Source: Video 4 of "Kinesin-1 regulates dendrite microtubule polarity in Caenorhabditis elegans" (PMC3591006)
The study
The authors compare microtubule orientation in the axon and dendrite of two bipolar neurons, DA9 and PHC, in living worms, and test what kinesin-1 (gene unc-116) does in it, using wild-type and mutant animals.

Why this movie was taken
It is one of a set of recordings of growing microtubule ends in the axon or dendrite of each genotype. It shows the ventral axon of a DA9 neuron in an unc-116(e2310) mutant, a viable, partial loss-of-function allele. EBP-2::GFP (an EB1 protein) binds briefly to growing microtubule plus-ends, so moving spots (comets) report where plus-ends grow and in which direction. One panel, greyscale; in the frames signal appears dark on a light background. The cell body is to the left. L4 worms were anaesthetised with levamisole on agarose pads. Methods give 8 frames per second over 25 s, matching the 200 frames; displayed at 10× speed. No scale bar is given. The caption says axon, though the main text cites this video alongside dendrite data.

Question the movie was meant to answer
In which direction, relative to the cell body, do EBP-2::GFP comets move in the ventral axon of this mutant?

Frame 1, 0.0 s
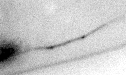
The DA9 motor neuron keeps its soluble pool of EBP-2::GFP in the cell body, and the one process of this bipolar cell that is in view leaves the soma as a thin shaft whose microtubules are tracks for motor transport. EBP-2 binds the GTP-tubulin-rich cap of a growing plus-end and leaves as that lattice matures, so each comet marks a microtubule while it elongates. Other work shows that worm axons hold plus-end-out microtubules, with comets running away from the soma, whereas dendrites hold mostly minus-end-out ones, with comets running toward it (PMC7375809). Kinesin-1 walks toward plus-ends and can also slide microtubules along one another (PMC7159925). This recording asks whether the axon keeps its polarity when UNC-116 function is reduced but not lost.

At the start, the soma is saturated with reporter and the process carries a weaker, continuous signal, probably unbound EBP-2 plus binding below resolution. Two denser accumulations stand out, an elongated one in the proximal process and a compact one farther out, and these are candidate growing plus-ends. A single frame cannot give their direction, and either could be a stationary cluster or a varicosity. The process fades near the soma and again distally, probably where it leaves focus, so comets there could be missed. The fainter line running alongside is probably another neurite or the body edge.

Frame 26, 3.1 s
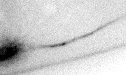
Two microtubules in the axon are growing away from the cell body, so both have their plus-ends out, the polarity expected of a normal axon, despite reduced UNC-116. Both EBP-2 accumulations advance distally in successive frames, by more than the slight drift of the soma, which argues against the stationary cluster or varicosity considered earlier. The proximal plus-end covers more distance and stays strongly labelled, with a trailing stretch of signal that lengthens behind it. That stretch could be cap lattice not yet cleared of EBP-2, or a second plus-end following closely.

The distal comet moves more slowly and dims until it barely stands out from the shaft. Its GTP cap is probably shrinking as growth slows or ends, although a small focus change could contribute; EB binding reports growth only, so shortening would be invisible. No comet clearly runs toward the soma, but two microtubules over three seconds cannot rule out a minority of reversed ones.

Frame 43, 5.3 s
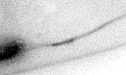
The proximal plus-end keeps growing away from the soma, so this microtubule remains plus-end-out with UNC-116 reduced. Its comet gains distance on the soma even after allowing for the whole neuron's slight distal drift.

The rear of the trailing EBP-2 stretch, by contrast, moves little more than the soma does and by 5.3 s is as dense as the front. Uncleared cap lattice should fade from the back, so the stretch more likely includes a second plus-end, newly started or nearly stalled, or EBP-2 held on a local microtubule bundle. Its direction cannot yet be read; a slow, soma-directed plus-end is not excluded.

The distal spot briefly sharpens, then moves no more than the drift and merges into the shaft, which fits growth that has paused or ended, although the shaft also softens in focus. No separate comet clearly runs toward the soma.

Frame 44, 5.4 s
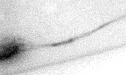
The axon shows no resolvable microtubule growth over this single-frame step of about an eighth of a second, and none is expected. At the growth rates reported for worm neurons, roughly a tenth to a few tenths of a micrometre per second, a plus-end would add only a few hundredths of a micrometre, well below optical resolution.

The proximal EBP-2 stretch keeps its rear and front in place, and its front is only slightly weaker. The soma pales sharply in the same step, but so does tissue with no reporter in it, while the process keeps its width. This is therefore a drop in brightness of the whole image, not EBP-2 leaving the soma or a cap being lost; soluble reporter could not leave the soma that fast. The distal shaft stays slightly denser along one segment, but nothing there can be followed as a moving comet.

The outward direction of the leading plus-end therefore still rests on the earlier seconds, and the direction of any second plus-end at the rear remains unread.

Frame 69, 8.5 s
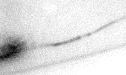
The leading microtubule keeps growing away from the cell body until about 8.3 s, so it still reads as plus-end-out with UNC-116 reduced. Its EBP-2 comet advances in small, fairly regular steps and separates from the dense rear patch, so growth rather than whole-neuron drift moves it. Growth is slower than at the start, at about two-thirds of the initial speed once drift is removed.

The rear patch holds its place for these three seconds and stays strongly labelled while the signal between it and the comet thins. This weakens the idea of an uncleared cap trail, which should fade from the back. A fully paused plus-end should also lose EBP-2, so the patch is more likely a very slowly growing end, repeated new starts, or EBP-2 held on a local bundle. It gives no soma-directed movement.

From about 7.9 s a small separate spot builds up ahead of the leading comet, too far ahead to be that comet at its pace, and it is distinct by 8.5 s. It lies close to where the distal comet began the recording. It may be a newly started or rescued plus-end, but it has not yet moved far enough to give a direction. The distal dense segment neither travels nor disappears, which fits a fixed site on the shaft rather than a growing end.

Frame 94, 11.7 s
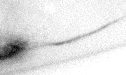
The axon gains a third plus-end-out microtubule: the small EBP-2 spot that built up ahead of the leading comet now reads as a growing plus-end. It sharpens to a peak near 9.6 s and moves away from the cell body until about 10.7 s, by clearly more than the neuron's slight outward drift, then stalls and blends into the shaft by about 11.5 s. It fades at nearly the same distance from the soma as the distal comet did earlier, so this stretch has carried outward growth twice. Whether the end was newly nucleated or rescued, perhaps on the same microtubule, remains unknown.

The former leading microtubule stops growing at the start of this interval. Its comet moves no more than the drift, dims abruptly by about 9 s, lingers weakly in place and is lost by about 11.3 s, as expected when the GTP cap is lost. The third comet brightens just ahead while this one dims, so a focus change is an unlikely cause.

The rear patch again only follows the soma's drift, which supports a local bundle or repeated short starts. No comet runs toward the soma, so every readable direction so far is outward despite reduced UNC-116.

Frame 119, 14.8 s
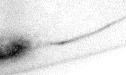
The axon goes through a quiet spell, with no new microtubule growth that can be followed along its middle or distal shaft. EBP-2 there stays weak and nearly even, and brief denser points do not persist as travelling comets. The former leading plus-end and the third one do not reappear, so both have probably paused or switched to shortening, although growth outside the focal plane would be missed.

The proximal EBP-2 patch barely moves until about 13.8 s, then shifts outward by 14.3 s. The soma shifts the same way in that step, so most of this is movement of the whole neuron. By 14.8 s the densest part of the patch has perhaps gained slightly on the soma, leaving a weaker stretch of signal behind it. This could be a plus-end starting to grow outward from the bundle or repeated-start site suggested earlier, but the gain is too small to count as another direction reading.

Just before and during this lurch, a faint shoulder of EBP-2 beyond the patch closes on it and merges with it. A short soma-directed comet could look like this, but so could the patch being carried outward into the shoulder, so it is not a readable reversal. No distinct comet runs toward the soma, and the outward polarity still rests on the earlier microtubules.

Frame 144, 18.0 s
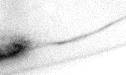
The axon stays in its quiet spell, and no microtubule grows far enough in these three seconds to give a new direction reading. The densest part of the proximal EBP-2 patch does not continue the slight outward gain suggested at 14.8 s. It slips a little toward the soma by about 17.5 s, more than the cell body itself moves, and has partly returned by 18.0 s. The possible plus-end starting outward from this site is therefore not supported, and the wavering is too small and irregular to count as soma-directed growth.

The weaker stretch behind the patch thins by about 16.3 s, and the patch itself is paler by 18.0 s. EBP-2 binding there is probably falling as short growth episodes end, although focus could contribute.

Farther out, a denser segment keeps its spacing from the soma, and a faint point in the mid-shaft at 18.0 s might be a new plus-end, but one frame gives no direction. The outward polarity still rests on the earlier three microtubules.

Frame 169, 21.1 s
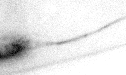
The axon still gives no new direction reading, but EBP-2 returns to one spot in the mid-shaft. The faint point flagged at 18.0 s lasts until about 19.0 s, is gone for the next second, and comes back from about 20.0 s, strongest near 20.7 s, in almost the same place. Each episode lasts about a second, long enough for a plus-end growing like the three earlier ones to have visibly moved on, so this is probably not a travelling comet. A site where plus-ends repeatedly start or are rescued but grow very little would fit, as would EBP-2 transiently held on a local bundle or varicosity. A fixed structure passing in and out of focus is less likely, because the shaft around it keeps its width and the other dense sites do not flicker with it.

The proximal patch also stays in place and remains paler and more drawn out, as if EBP-2 binding there is modest and spread out. The distal dense segment keeps its spacing from the soma, so it is behaving as a fixed site on the shaft and not as a growing end. The outward polarity still rests on the three earlier microtubules.

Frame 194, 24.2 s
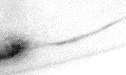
The axon stays mostly quiet, and no plus-end travels far enough to add a secure direction reading. The mid-shaft EBP-2 spot drops to a faint trace by 21.6 s, is lost by about 22.5 s and does not return as a distinct point. That fits short episodes of EBP-2 binding better than a lasting bundle or varicosity.

The distal dense segment wavers around the same distance from the soma throughout, with no shift beyond its own uncertainty. As it keeps pace with the cell body as the neuron drifts, it is most simply a fixed place on the shaft where more EBP-2 lies, such as a bundle or varicosity, and it supports neither outward nor soma-directed growth.

The proximal patch holds position, as expected for a bundle or a site of short, repeated starts. With the recording nearly over, the three readable microtubules in this one mutant axon all grew away from the cell body. Such a small sample cannot exclude a few reversed ones.

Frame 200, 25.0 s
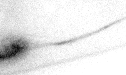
The axon ends the recording without another readable microtubule growth event. The distal EBP-2 segment and the proximal patch both keep their spacing from the soma and only redistribute in place, which still fits local bundles, varicosities or, at the patch, repeated short starts.

All three microtubules that could be followed grew away from the cell body. If the process is the axon, as the caption says, this one kept at least part of its normal plus-end-out array with reduced UNC-116. Residual kinesin-1 activity may be enough, or axonal polarity may depend little on this motor; one neuron cannot separate these. If it were instead a dendrite, the same outward growth would be a reversal of the wild-type minus-end-out arrangement, and one already known from other work: dendrites in unc-116 mutants contain mainly plus-end-out microtubules (PMC12646758, PMC7375809). Outward comets alone therefore cannot tell axon from dendrite in this mutant, so the process's identity decides whether this is retained or altered polarity.

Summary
A DA9 microtubule carries EBP-2 on its GTP-tubulin cap only while its plus-end grows, so comet direction reports polarity. In this mutant process, two plus-ends grew away from the cell body from the start. The distal one slowed and merged into the shaft by about 5.3 s. The proximal one kept advancing, at a falling speed, until about 8.3 s, separated from a dense patch behind it, dimmed in place and was lost by about 11.3 s. A third end appeared ahead of it at about 7.9 s and ran outward until about 10.7 s. These comets outpaced the neuron's slight outward drift.

From about 11.7 s the process was quiet. The proximal patch and a distal dense segment mostly followed the soma, as fixed sites would, and a mid-shaft spot came and went in place between 18 and 22 s. Growth had probably paused or ended in the tracked microtubules, but EBP-2 does not show shortening. A sharp fall in brightness at 5.4 s affected the whole image and is not biological.

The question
All three readable microtubules grew away from the cell body, so their plus-ends were out; none clearly grew toward it. The evidence is the advance of the two initial comets (0.0 to 3.1 s), continued travel of the proximal one (to 8.3 s), and the third comet (8.5 to 10.7 s). Later frames add no secure direction; a faint shoulder that closed on the proximal patch near 14 s coincided with a lurch of the neuron and cannot be read as reversed growth.

The movie answers partly: the direction is clear for these microtubules, but three in one neuron cannot exclude a reversed minority. If this is the axon, some normal polarity persists with reduced UNC-116. It cannot show whether residual kinesin-1 suffices. The conflict between caption and text over the process's identity matters, because unc-116 mutant dendrites are also mainly plus-end-out (PMC12646758) and the companion recording of a mutant dendrite shows outward comets too. The short process and framing resemble the wild-type axon recording more than either DA9 dendrite recording, which favours the caption without proving it.

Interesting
1. EBP-2 stays concentrated at one proximal site while a plus-end separates from it outward. This could be a microtubule bundle or a site of repeated starts. Persistence is clear; the mechanism is uncertain. Imaging tubulin and γ-tubulin with EBP-2, with photobleaching of the patch, would test whether EBP-2 exchanges there and whether new ends emerge.

2. The third comet appeared close to where the distal comet began the recording and faded at nearly the same distance from the soma. One microtubule may have shrunk and been rescued, or the shaft may hold a site that stops growth. A separate mid-shaft spot was present at about 18 to 19 s, absent for a second, and back in place from about 20 s, without travelling. The positions are clear; the mechanism is uncertain, with two passes and two episodes. Fast volumetric imaging with labelled tubulin would show whether rescue or new nucleation is responsible.

3. Readable growth falls within the first 11 s or so. The shaft's reporter signal and width are nearly unchanged at the end, which argues against bleaching or focus loss as the main reason. Growth could come in bursts, or this could be chance or an effect of light or levamisole. Confidence that it is biological is low. Longer, lower-dose recordings in several wild-type and mutant neurons, including drug-free immobilisation, would test this.

